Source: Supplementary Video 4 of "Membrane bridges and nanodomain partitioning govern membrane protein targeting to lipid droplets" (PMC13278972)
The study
The authors track single molecules in living human SUM159 breast cancer cells to study how proteins made in the endoplasmic reticulum (ER) membrane get to the surface of lipid droplets, which are fat stores covered by a single phospholipid layer. Seipin is an ER protein of the lipid droplet assembly machinery.

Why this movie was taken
To record the behaviour of seipin itself in relation to lipid droplets. Seipin is tagged at its own gene with sfGFP (green); lipid droplets are magenta. The movie legend does not name the droplet dye; a related figure uses Halo-tagged Plin3 in cells fed oleic acid overnight, but it is not certain that this applies here. One panel, two colours overlaid, showing part of a cell. Imaged continuously by inclined-light-sheet (HILO) fluorescence microscopy at about 30 frames per second; the printed clock runs from 0 to 21.638 s. Some frames of the file may be repeats. Scale bar 10 µm.

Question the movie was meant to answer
Where is the seipin signal relative to lipid droplets, and how does it move over time?

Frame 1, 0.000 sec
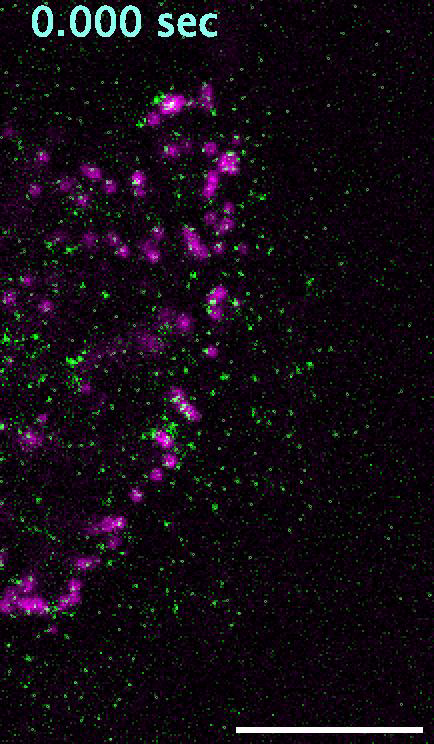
This cell holds a stock of already formed lipid droplets, with seipin spread through its ER as discrete foci, some beside droplets and others apart from them. Each droplet is a neutral-fat core under a phospholipid monolayer. Other work shows that human seipin assembles into a ring of about eleven subunits in the ER membrane, where, with its partner LDAF1, it helps triglyceride condense into a droplet and then stays at the neck joining droplet to ER. Such a neck could let membrane proteins pass from the ER bilayer to the droplet monolayer, or restrict them. Because sfGFP is on the endogenous gene, the foci report seipin at native levels, and a ring carrying many tags should appear as a compact spot.

Here droplets lie singly or in short clusters, many along an arc that may border the nucleus or a thicker cell region. Several carry a seipin focus at their edge or overlapping them, as on the paired droplets and the short chain, while other foci have no detectable droplet, including some in the sparser periphery. Isolated bright pixels are partly camera noise, so only compact clusters are convincing. One frame cannot separate attachment from chance overlap; the coming seconds will test whether droplet-associated seipin stays put while free seipin roams the ER.

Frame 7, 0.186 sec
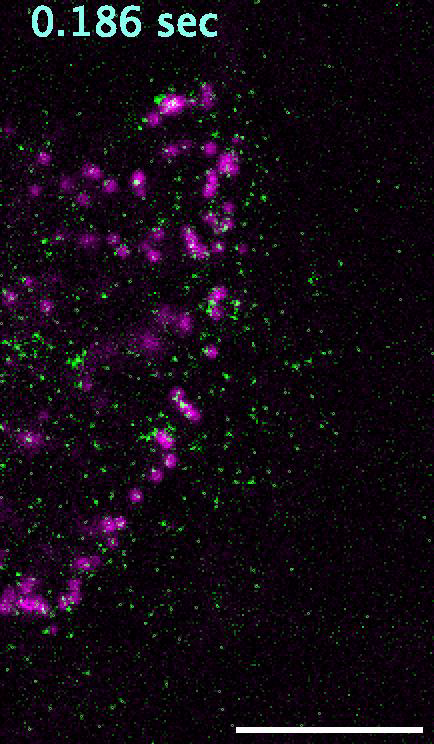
Seipin on droplets is holding its place over these 0.19 s. Within the short droplet chain it sits at about three separate points, each keeping its position along the row, and seipin beside the droplet just below and along the paired droplets also remains, though with flickering shape and brightness. Signal that keeps returning to one spot on a droplet is more than chance noise, and it fits seipin held at ER–droplet necks, although the necks themselves are not resolved. The in-focus droplets barely move, so this says nothing yet about whether seipin travels with its droplet.

Some foci without a detectable droplet, including the interior cluster, also persist roughly in place. An ER protein diffusing at about 0.1 µm²/s (an assumed value for a large complex) would move only some 0.3 µm in this time, so free and anchored seipin cannot yet be told apart. Fainter peripheral foci change too much between frames to follow, probably because few photons are collected from native-level seipin.

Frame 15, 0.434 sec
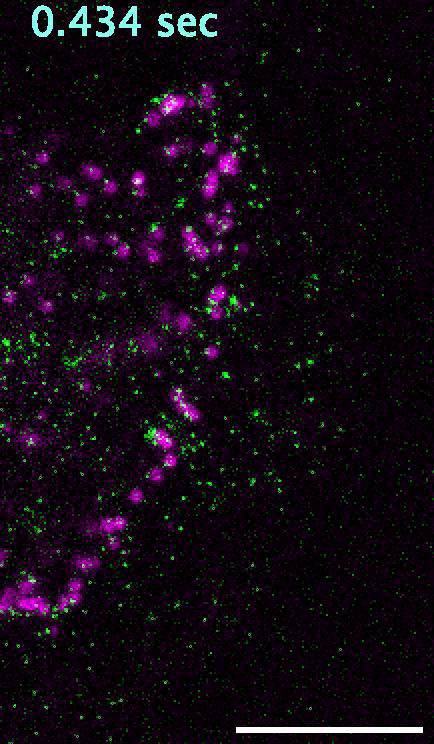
Seipin stays concentrated at several droplets, but stillness does not yet set it apart from droplet-free seipin. Beside the droplet just below the short chain, seipin signal returns in every frame on the same flank, consistent with complexes held at or near an ER contact. A compact focus about 1.5 µm from the nearest single droplet also keeps its place to within a few tenths of a micrometre, so over 0.25 s a seipin complex without a detectable droplet can look just as still. It could be diffusing slowly in its ER tubule, or sitting on a droplet too small to detect.

The interior droplet-free cluster loosens and dims after 0.310 s, perhaps because several complexes move apart or leave focus, though low photon counts could contribute. In the chain, seipin keeps to the same few points along the row, brightening at one while dimming at another, as expected of several contacts that each flicker rather than one complex moving between droplets. The droplets themselves hardly move.

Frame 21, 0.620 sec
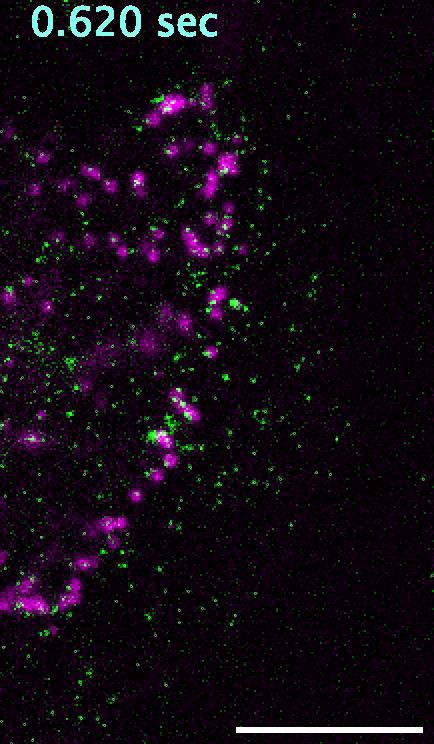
Seipin remains enriched at the droplet just below the short chain, with signal on the same flank in every frame, now for more than 0.4 s since that site was first followed; repeated return favours a lasting association, though exchange between complexes at one site would look the same. From 0.496 s, seipin gathers again in the gap between this droplet and the chain, probably in ER running between them. Whether it moved there or came into focus is unclear, as no single focus can be traced into the gap.

Seipin is equally still with and without a visible droplet. The focus about 1.5 µm from the nearest single droplet stays within roughly 0.2 µm over this interval. Another, about 1 µm from the centres of the paired droplets, persists and looks more compact at 0.620 s; it lies at the edge of a small dim droplet, so it is probably a contact of its own. Stillness over a fraction of a second therefore does not mark droplet attachment: droplet-free complexes may diffuse slowly, be held in the ER, or mark droplets too small to detect. The visible droplets hardly move.

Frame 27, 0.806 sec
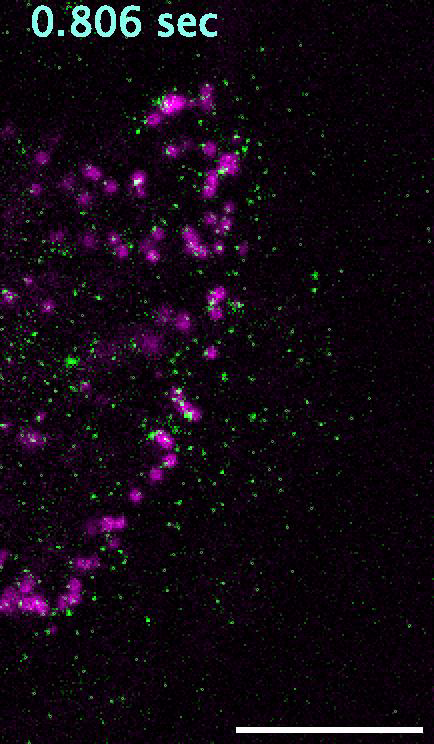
Seipin rises on the chain while easing at the droplet below it, without leaving any of these sites. On that droplet, signal returns to the same flank in every frame but is about a third weaker by 0.806 s; the gap beside it fades by a similar fraction and breaks into scattered spots from 0.682 s. Because flank and gap fade together, this interval does not separate seipin held at a contact from looser complexes in the ER between droplets: few photons, blinking or a slight focus change would dim both. On the chain's lower droplet, by contrast, seipin brightens without changing place. The focus on the small dim droplet beside the pair spreads and dims by about half, while seipin persists along the pair's flank.

Lack of a visible droplet does not predict dispersal either. The interior cluster is compact again from 0.682 s and keeps its place, so its earlier loosening was probably reversible flicker or focus change rather than lasting separation. The focus about 1.5 µm from a single droplet also remains. The visible droplets barely move.

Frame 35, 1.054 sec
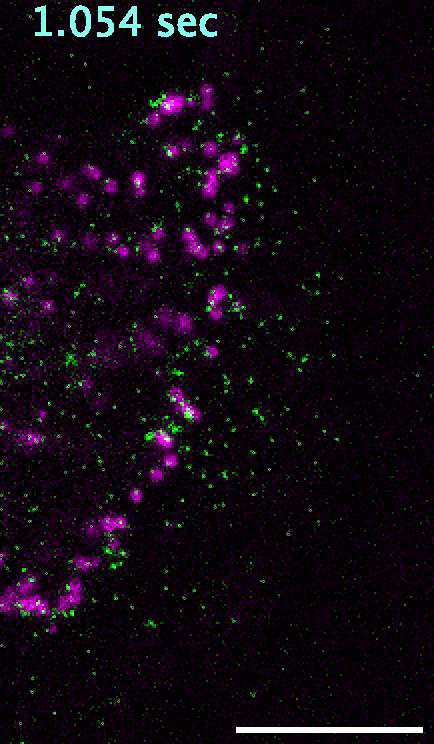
Seipin thins out and returns in the ER around droplets while keeping its place on at least one of them. On the droplet just below the short chain, signal occupies the same flank in every frame, about as strong at 1.054 s as at 0.806 s. In the gap beside that droplet seipin nearly doubles, clearly by 0.930 s, and is still there at 1.054 s: complexes may have re-entered this stretch of ER, or the same ones flickered or moved out of focus and back. No focus can be followed from gap to droplet, so this does not show capture.

Away from visible droplets, the interior cluster stays compact until 0.992 s, then loosens somewhat at 1.054 s without leaving its site. That suggests complexes jostling within a small patch of ER, though sparse photons could look similar. The visible droplets barely move, so whether seipin travels with them remains untested.

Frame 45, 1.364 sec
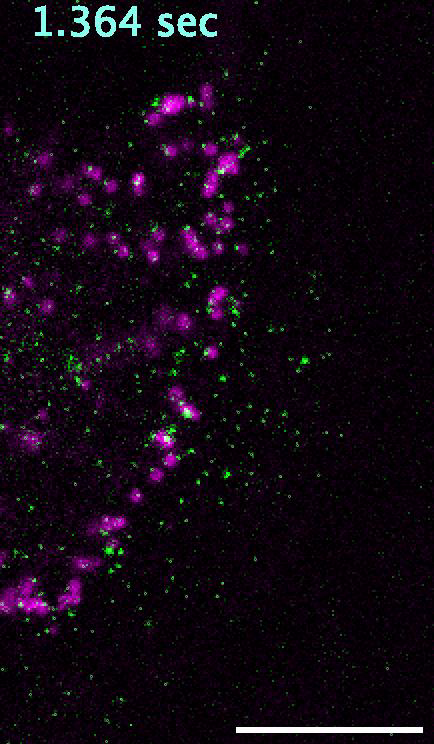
Seipin holds its place both on droplets and far from them. In the short chain, its brightest signal overlies the same point on the lower droplet in every frame, peaking near 1.24 s, while a weaker point on the neighbouring chain droplet also keeps its position; the chain therefore carries more than one seipin site. On the droplet just below, the outer-flank signal thins while seipin over the droplet persists and the adjoining gap gathers a compact focus. Seipin may occupy several places around this droplet, though whether it moves between them cannot be followed.

In the sparse periphery, a focus nearly 5 µm from any visible droplet recurs within a few tenths of a micrometre and is compact at 1.364 s. Slow diffusion or ER confinement could explain this without a visible droplet.

In the interior, the cluster jostles in its patch about a micrometre from a small, dim droplet. A separate seipin focus sits on that droplet's near flank, about 0.4 µm from its centre, so what looks like the cluster stretching toward the droplet is probably cluster plus a standing droplet contact. Visible droplets barely move.

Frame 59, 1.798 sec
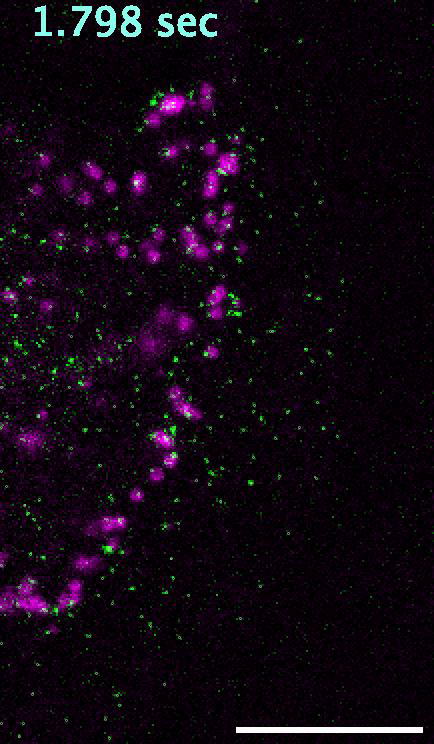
Seipin stays with one droplet while its signal weakens at both a droplet site and a droplet-free site, so having a droplet nearby does not by itself decide how steady the signal is. On the droplet just below the short chain, seipin overlies the droplet in every frame and keeps recurring as a focus in the adjoining gap, which strengthens the case for lasting association there, although exchange of complexes remains possible. In the chain, signal recurs on the same droplet through 1.612 s, then drops to about half at 1.736 and 1.798 s. Release, defocus or sparse photons could all explain that.

The interior cluster contracts to a compact focus by 1.488 s, then breaks into scattered spots by 1.736 s, while the separate seipin on the flank of the small dim droplet nearby keeps its place. The far peripheral focus is also no longer compact at 1.798 s, perhaps because seipin diffused through the ER or left focus. On the small dim droplet beside the pair seipin persists, with looser signal around it that is probably in adjacent ER. Visible droplets barely move.

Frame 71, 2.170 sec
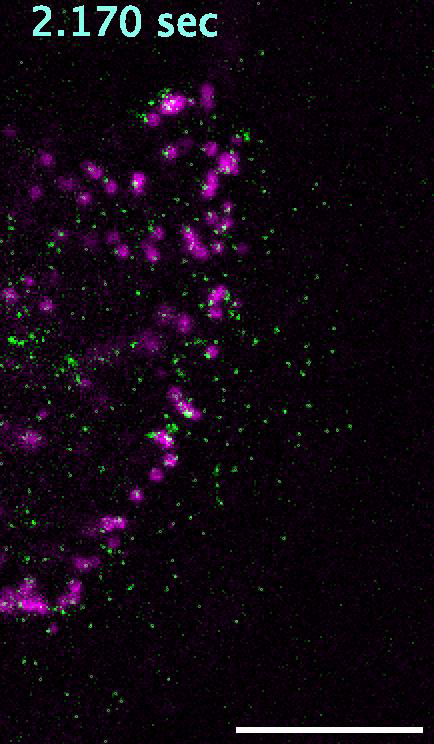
Seipin is back on the chain droplet where it had dimmed, so that weakening was flicker or defocus, or exchange of complexes, rather than lasting release. Signal overlies the same part of the chain from 1.860 s and is strong there from 1.984 s. On the droplet just below, seipin stays over the droplet, and the gap toward the chain keeps a focus near one place through 2.108 s with brief scatter; such a focus could be held in the intervening ER, and none can be followed onto a droplet.

Away from visible droplets, the interior cluster also recovers: it is compact at 1.860 and 1.922 s, then spreads again without leaving its patch, which fits complexes moving within a confined stretch of ER. Seipin on the small dim droplet beside the pair becomes patchy and is weak by 2.170 s.

Under these flickers, seipin signal has been falling steadily across the cell since the start, by roughly a sixth on droplets and nearly a third in the ER away from them. A loss this smooth and widespread under continuous illumination is probably bleaching of sfGFP. The visible droplets barely move.

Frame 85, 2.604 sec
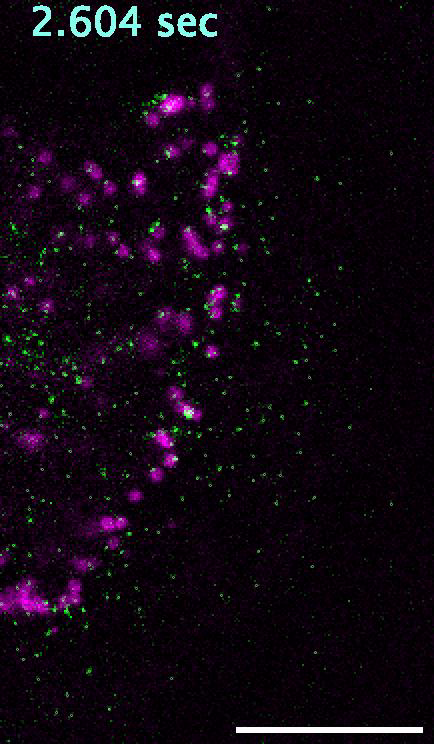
Seipin stays on one chain droplet while it fades from the neighbouring droplet and the droplet-free interior cluster comes apart. On the chain, signal overlies the same part of the droplet in every frame and is strongest at 2.604 s, as expected if complexes are held at or near an ER contact. Over the droplet just below, seipin falls to a small fraction of its level, and its flank and gap signals are sparse by the end. Defocus should spare neither neighbour equally sharp, so blinking, exchange or movement into nearby ER is more likely, but none can be traced.

The interior cluster is dense at 2.232 s, loosens by 2.356 s and is scattered spots from 2.480 s onward. The complexes have probably spread through nearby ER or left focus; earlier dispersals reversed, so this may too. Seipin on the flank of the small dim droplet nearby does not scatter with it.

The focus on the small dim droplet beside the pair, weak at 2.170 s, is detectable again by 2.480 s. Seipin also becomes more evident beside another small droplet, but its arrival cannot be traced. Visible droplets barely move.

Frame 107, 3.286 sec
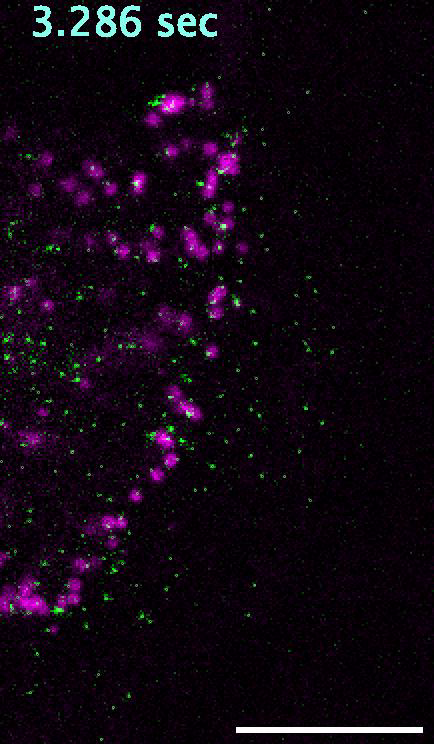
Seipin weakens on the chain droplet without leaving it, so this interval blurs the contrast I drew at 2.604 s. Its signal on the chain is strong through 2.852 s, then falls to about half while keeping the same position. Similar dimming here reversed before, so flicker, defocus or exchange of complexes is as likely as release. On the droplet just below, seipin stays faint over the droplet itself but recurs at its edges and in the gap, and is prominent there at 3.286 s. Seipin also keeps recurring on one flank of the large droplet at the far end of the arc, consistent with complexes held at or near an ER contact.

The interior cluster had not come apart for good: seipin regathers from 2.728 to 3.100 s, then loosens again. Through this, a compact focus stays on the flank of the small dim droplet next to it, about 0.4 µm from the droplet's centre. The droplet focus holding still while its neighbours in the ER rearrange is what a standing contact would give. The focus on the dim droplet beside the pair is compact again at 3.286 s, and the in-focus droplets barely move.

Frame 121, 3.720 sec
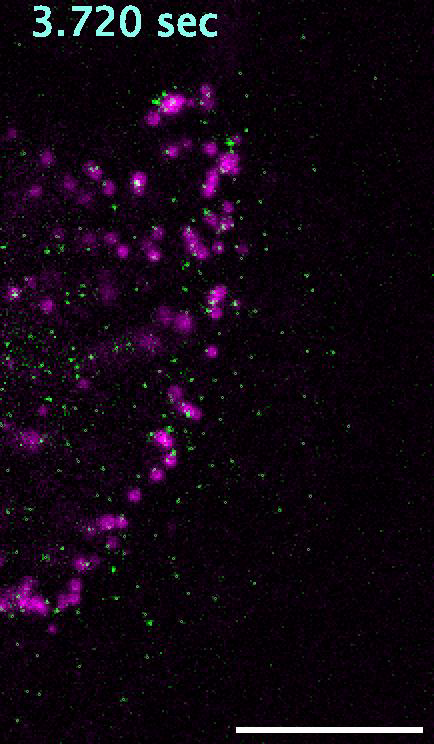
Seipin keeps returning to particular droplets while its looser ER gathering disperses again. Signal is present on the same end of the chain droplet, recovering somewhat at 3.348 and 3.596 s before easing, so the weakening up to 3.286 s was not lasting release, although exchange, flicker and focus change remain possible. Seipin also stays on the outer flank of the large droplet at the far end of the arc, evidence for complexes held at or near an ER contact. On the droplet just below the chain, it persists at the outer flank but is sparse over the droplet.

The interior cluster is dense at 3.348 s and thins by 3.658 s, while seipin on the near flank of the small dim droplet stays put. Surrounding interior foci become sparser too. Complexes may be spreading through the ER, but signal away from droplets has now fallen by nearly half since the start and by about a third on droplets, so bleaching is probably the main cause of the general loss. The focus on the dim droplet beside the pair also loses compactness. Visible droplets barely move.

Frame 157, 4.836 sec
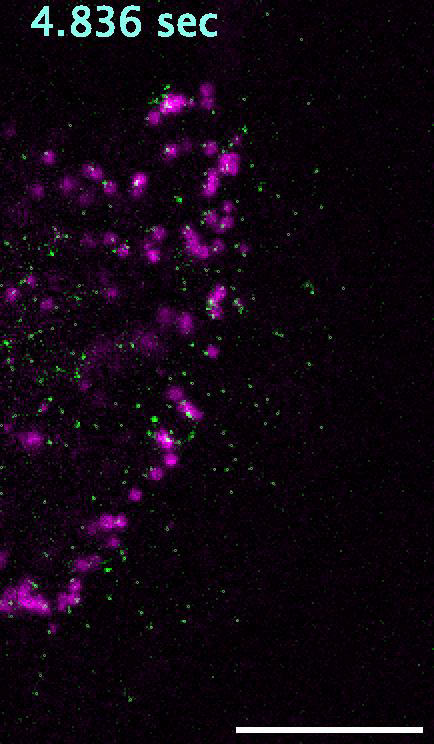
Seipin gathers more visibly on the paired droplets while remaining at sites seen earlier. Its signal on the pair is patchy until 4.092 s, then forms a denser strip along the interior-facing flank that is evident from 4.278 through 4.836 s. Complexes may have reached this contact from the surrounding ER, come out of a dark state, or come into focus, since none can be followed in. The focus on the small dim droplet off the opposite side persists, so it is not the obvious source.

Seipin also recurs on the chain droplet and returns over the droplet just below it, at the same point it occupied before its dim spell, supporting lasting residence at or near an ER contact. On the flank of the large droplet at the far end of the arc it stays but thins.

The interior cluster loosens and regathers again, while the small dim droplet beside it keeps its own flank focus. In the sparse periphery, seipin nearly 5 µm from any visible droplet is compact at 4.836 s, so compact foci still do not require a detectable droplet. In-focus droplets barely move for most of the interval.

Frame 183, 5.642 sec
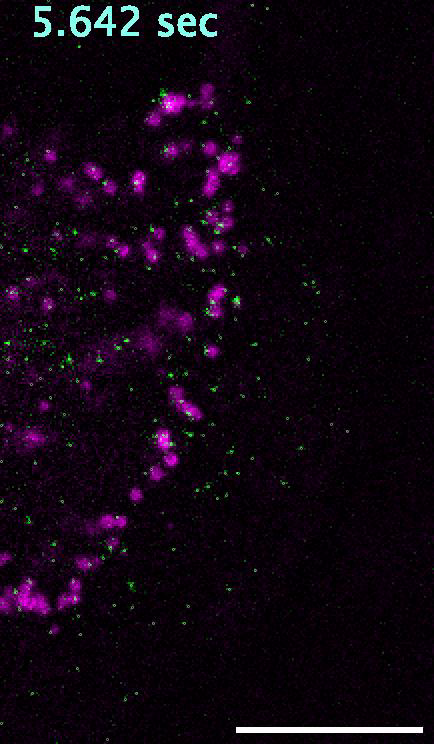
Seipin stays with a droplet that moves. The elongated droplet just below the chain, probably two touching droplets, is turning on the spot by some 20–25°, swinging its lower member about 0.3 µm, and the seipin focus over that member shifts with it. The signal is strong at 5.208 s, scattered around 5.5–5.6 s and never fully absent. This is the first sign that seipin travels with its droplet, as a complex fixed at an ER–droplet neck would, with ER and droplet shifting together. Seipin on the same droplet's outer flank does not follow: it is sparse by 5.518 s, so that pool was probably in neighbouring ER or more loosely held.

Another focus comes and goes about 1 µm beyond the chain's other end, where patchy signal already lay at 5.332 s, so a transfer from the droplet is not supported. Seipin recurs on the paired droplets, now more on their lower member, and the focus on the small dim droplet beside them is compact at 5.642 s.

In the interior, the small dim droplet's flank focus gives way to an elongated strand of signal leading off it. The far peripheral focus persists to 5.332 s before breaking up.

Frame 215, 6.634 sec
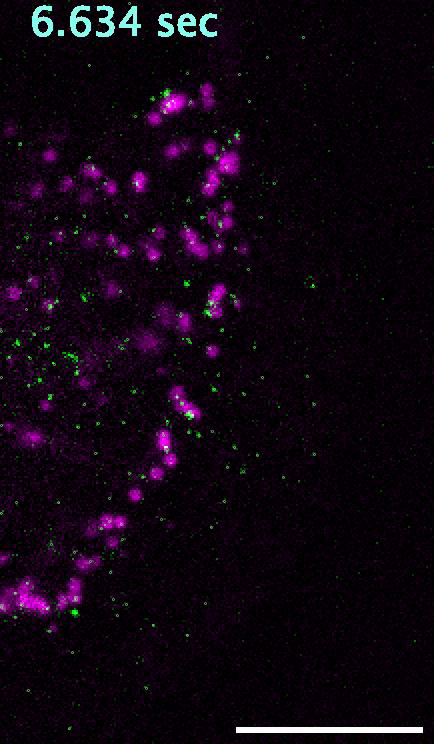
Seipin remains on the droplet just below the chain in its turned position. That droplet now stands some 35° from its orientation in the first seconds, and the seipin focus lies on its lower tip, about 0.4 µm from where it sat before the turn. Keeping to one end of the droplet through the movement favours seipin being attached to the droplet, whether the same complexes stayed or others took their place at that contact. The focus beyond the chain's other end only comes and goes. Seipin is strong on the chain itself at 6.634 s.

The paired droplets keep seipin on their lower member throughout, and the small dim droplet beside them keeps its focus, brightest at 5.952 s and dimmer from 6.138 s. Over the large droplet at the arc's end signal persists, but its outer-flank strand has largely faded, as expected if that seipin lay in adjoining ER or has bleached. Seipin also recurs on a small interior droplet.

The interior cluster gathers and loosens again, and the far peripheral focus recurs near its old place.

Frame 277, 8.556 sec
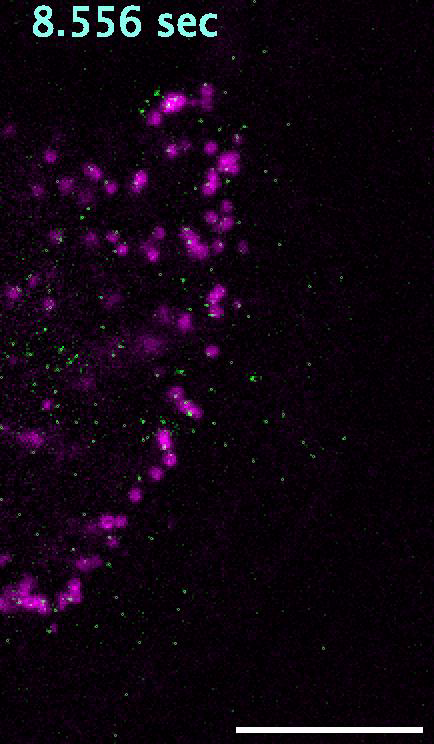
Seipin again favours particular droplets, while its signal keeps thinning across the whole cell. The droplet just below the chain stays in its turned position, with seipin on its lower tip, away from the chain; extra spots between that tip and the next arc droplet probably lie in adjoining ER. The paired droplets carry signal through 8.246 s before little is left at 8.556 s, and the small dim droplet beside them keeps a weak focus. The chain's signal becomes sparse in single frames but holds its position. At the arc's far end foci lie near the large droplet, some clear of its edge, as well as on it.

By now droplet signal is a little under half of its starting level and ER signal about a third. Such a general, smooth loss is best explained by bleaching, with flicker and exchange on top, since no focus can be followed off a droplet.

Stillness again occurs without a visible droplet: a focus about 2 µm from the chain stays within about 0.2 µm from 7.564 to 8.246 s. The interior cluster persists as an elongated strand near its old site, and the far peripheral focus recurs near its place through 8.246 s.

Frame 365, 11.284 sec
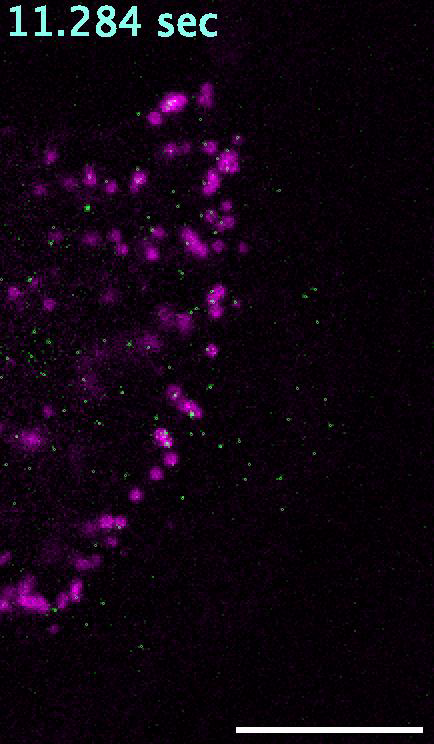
Seipin follows the droplet just below the chain as it swings back. The droplet holds its turned position until about 9.4 s, then returns to nearly its original orientation by about 10.7 s, and the seipin focus on its lower member moves back with it. It is strong at 11.284 s. Having kept to the same member through both turns, this seipin is very probably attached at an ER contact that moves with the droplet; the tug could come from ER or cytoskeleton, neither of which is labelled.

On the paired droplets, signal is sparse at first, spreads over both members by 9.920 s, then declines. At 9.052 s and 10.416 s seipin is also conspicuous on the small dim droplet beside the pair, and it shows repeatedly on the single droplet between chain and pair. These sites brighten and dim against a cell-wide decline that continues, so bleaching goes on underneath.

A focus between two interior rows of droplets recurs within about 0.3 µm across 2.7 s and is compact at the end. Free diffusion at the 0.1 µm²/s I assumed would typically carry it about 1 µm, so it is probably confined or slower. The interior cluster fades to scattered spots.

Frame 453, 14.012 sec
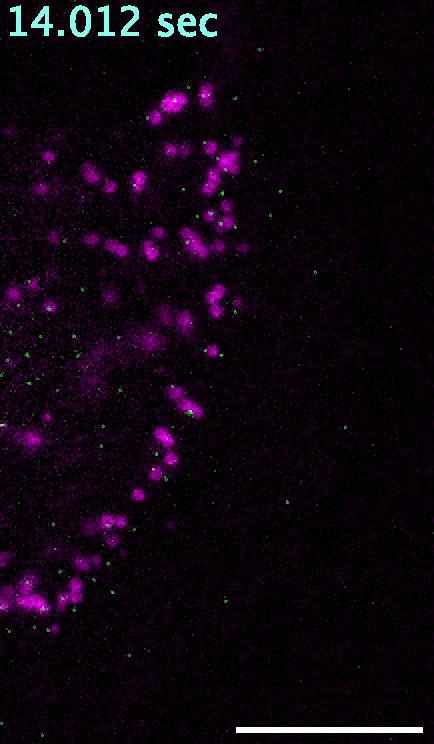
Seipin ends a long stay at one spot in the interior ER while keeping its hold on the chain droplet. The focus between the two interior rows stays within about 0.1 µm through 12.152 s, extending a residence of at least 3.5 s, then is missing from 12.648 s onward. Confined seipin may have escaped into the surrounding ER or left focus; a ring carrying many tags would be expected to bleach gradually, but small assemblies could go dark quickly. No departing complex can be traced.

On the chain, signal recurs over the lower droplet throughout, strongest at 11.780 s, again favouring a lasting ER contact. Seipin also stays on the lower member of the droplet just below until about 13 s and is weak afterwards. The paired droplets keep seipin until 13.144 s but show little by 14.012 s, in line with the continuing loss of signal across the cell, which probably reflects bleaching.

One interior droplet moves roughly 0.4 µm toward its row neighbour, perhaps carried by ER or cytoskeletal motion. Faint seipin signal lies on it before and after the move, so seipin may have gone along, while the neighbour keeps its own focus at one edge. Droplets along the arc barely move.

